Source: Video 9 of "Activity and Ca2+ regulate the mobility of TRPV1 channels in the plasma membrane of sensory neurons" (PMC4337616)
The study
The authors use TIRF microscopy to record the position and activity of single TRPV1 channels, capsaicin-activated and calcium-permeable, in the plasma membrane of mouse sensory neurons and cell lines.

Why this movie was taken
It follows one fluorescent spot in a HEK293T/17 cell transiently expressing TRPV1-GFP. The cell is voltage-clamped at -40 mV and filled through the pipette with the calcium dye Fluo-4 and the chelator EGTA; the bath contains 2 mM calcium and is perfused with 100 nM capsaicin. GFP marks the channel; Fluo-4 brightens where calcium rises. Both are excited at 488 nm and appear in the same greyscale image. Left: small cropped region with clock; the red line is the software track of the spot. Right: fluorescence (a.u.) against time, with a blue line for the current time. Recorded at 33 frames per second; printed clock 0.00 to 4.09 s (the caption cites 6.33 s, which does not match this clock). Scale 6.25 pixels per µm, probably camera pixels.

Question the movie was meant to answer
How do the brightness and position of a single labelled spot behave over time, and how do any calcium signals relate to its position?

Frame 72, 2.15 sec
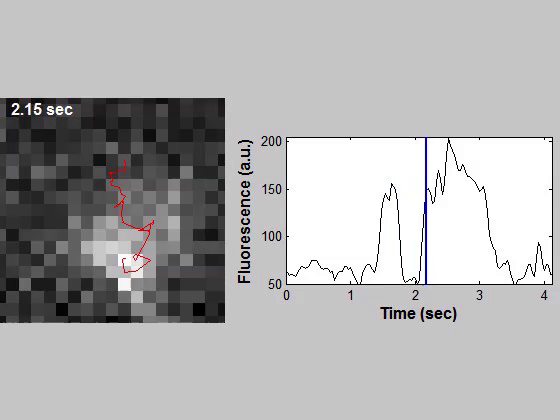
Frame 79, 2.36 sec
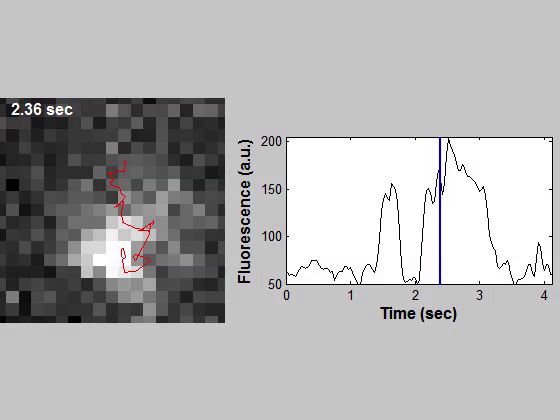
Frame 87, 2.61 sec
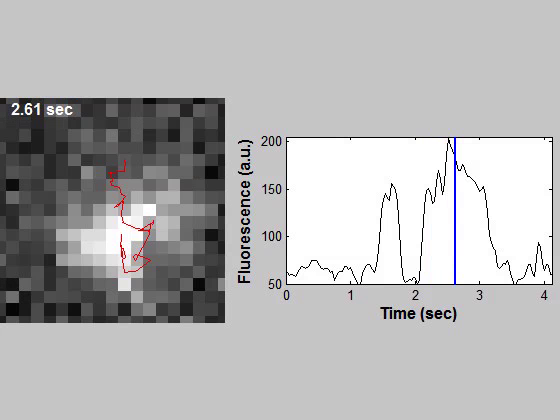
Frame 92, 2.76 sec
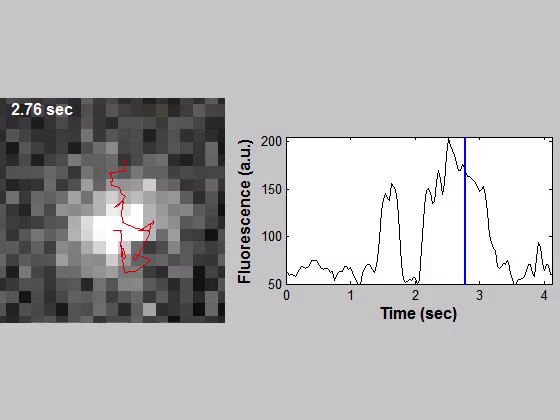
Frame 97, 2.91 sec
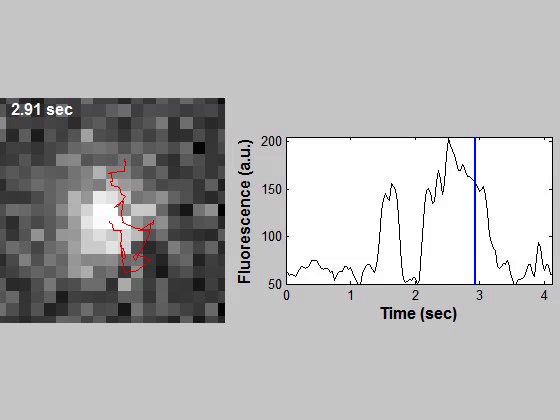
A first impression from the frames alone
The extra lobe during the 200 a.u. surge lies almost where the first burst was centred, so two calcium sources may take turns and briefly overlap. Seen: the first burst (frames 50-58) and the early second burst (frames 70-79) have separate centres. Around the highest signal (frames 82-89) a bright lobe appears away from the second core, close to the first burst's bright pixels. It then merges into or fades toward the main core. The trace is about 150 before and after, and about 200 at the peak. Inference: the bursts may come from two neighbouring TRPV1 channels, A then B, with A reopening in part during the surge. One track would then join two molecules across the blank interval. This goes beyond the notes, which allow a neighbour but do not link the lobe to the first burst's site. A single moving source partly masked by the dark hollow could give a similar shape.

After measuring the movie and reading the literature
Calcium side lobe: one channel likelier than two
In this one recorded event, the bright lobe beside the calcium cloud is real and lies near the first burst, but it is already there when the second burst starts, so it does not by itself show a second channel opening at the peak; one moving channel is the likelier source, not a proven one.

Limits first. This is 1 event in 1 cell, with no independent repeat. Clamp current and bleach steps, which would decide between one and two channels, are not available. The one decisive fit that could be run went against a simple single source: in held-out frames, adding a fixed source at the other burst's site beat a round or elliptical single source in 10 of 12 windows.

What is seen: a lobe beside the calcium cloud, in Video 9 and in Video 10, a wide view of the same event without strong temporal smoothing. It lies about 0.1 µm from the main spot of late burst 1.

Its timing differs from the first reader's account. It is present when burst 2 begins. The lobe/core ratio is 0.61, 0.36 and 0.48 in the three windows before the surge and 0.49 at its onset; only in frames 86-89, as the core fades, does it reach 0.69. The better fit with a second site is likewise found before the surge and, reversed, in burst 1. It therefore does not single out an opening of channel A at the peak.

The dark hollow beside the lobe is explained. Video 9 behaves as the recording minus its own dark-interval frames, and a spot sat at the hollow in those frames. The subtraction printed it as a hole. The lobe survives without that subtraction.

The spot lies between the two burst sites in the interval between them, as expected if one channel closed, moved about 0.4 µm and reopened. Its brightness is near that of the GFP spot in Video 9, yet 1.6 to 2.2 times the pre-burst spot in Video 10, so residual calcium may contribute. Positions before, during and after form a continuous path, and both bursts begin with similar integrated signal (1891 and 1922).

Against one channel: the lobe stays fixed while the core moves; frames 86-89 exceed a one-source simulation; and the surge total, 1.45 times frames 71-74, is about twice frames 75-77, with a wide interval.

I favour one moving channel at about 65%, the source paper's own reading of Figure 5, against about 30% for two channels, independent or coupled. Why the cloud is uneven is untested: the region crosses the cell edge, but footprint weighting did not remove the lobe. The 200 a.u. level remains unexplained.

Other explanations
A. Two independent channels, A then B, partly overlapping (about 22%). For: lobe close to the burst-1 site; fixed lobe position; a fixed second site improves held-out prediction in 10 of 12 windows; excess at 86-89; surge total about twice that of 75-77. Against: B's site is also lit in burst 1, and A's from the onset of burst 2; amplitudes correlate at 0.83 over 71-86; both go off together; no relative step at the surge onset; a spot lies between the sites in the dark interval.

B. Two channels gating together (about 8%). For: the same 10 of 12 windows, with co-variation explained. Against: it needs both bursts to be coupled events with reversed weights; no clamp current to test it.

C. Lobe wholly a subtraction artefact (about 5%). The hollow is one, and sharpens the lobe edge in Video 9. Against: the lobe survives baselines that exclude the dark interval.

D. Five-frame averaging (Methods): can widen a moving cloud, cannot link burst 1 to frame 82, and the lobe is present in Video 10.

E. Compression or saturation: both movies are compressed; the lobe is unsaturated and present in both.

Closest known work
PMC4337616 (source, opened): nearest; same event, read as one moving gating channel. My favoured reading is the same. What is left as new is small and technical: the lobe itself, and the origin of the hollow as a subtraction imprint. PMC4360655 (opened in passages): clustered CaV1.2 channels give multi-quantal, often coupled sparklets; similar idea of neighbours summing, different channel, no two separated lobes in the passages read. PMC3974850 (opened in passages): L-type sparklets by TIRF in bladder muscle, taken as quantal events of one channel or complex; no moving source in the passages read. PMC2952625 (search abstract only, not opened): TRPM8 mobility.

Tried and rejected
Footprint-weighted one-source fits (three profiles, three gains) did not abolish the two-site shape. An elliptical single source beat the round one in 10 of 12 windows but lost to the fixed-second-site model in 10 of 12. SVD of frames 71-104 (0.82, 0.06, then 0.011) cannot separate drift from two fixed sources. First search for the event in Video 10 failed because the box line was included. Newly drawn red track pixels were too noisy to give the dark-interval position. Video 7 edge-spot elongation (1.22 and 2.34) not used: the drawn outline and poor centring may contaminate it. My first draft said that the surge total argues against doubling and that the lobe kept a constant ratio; both were too strong and are withdrawn.

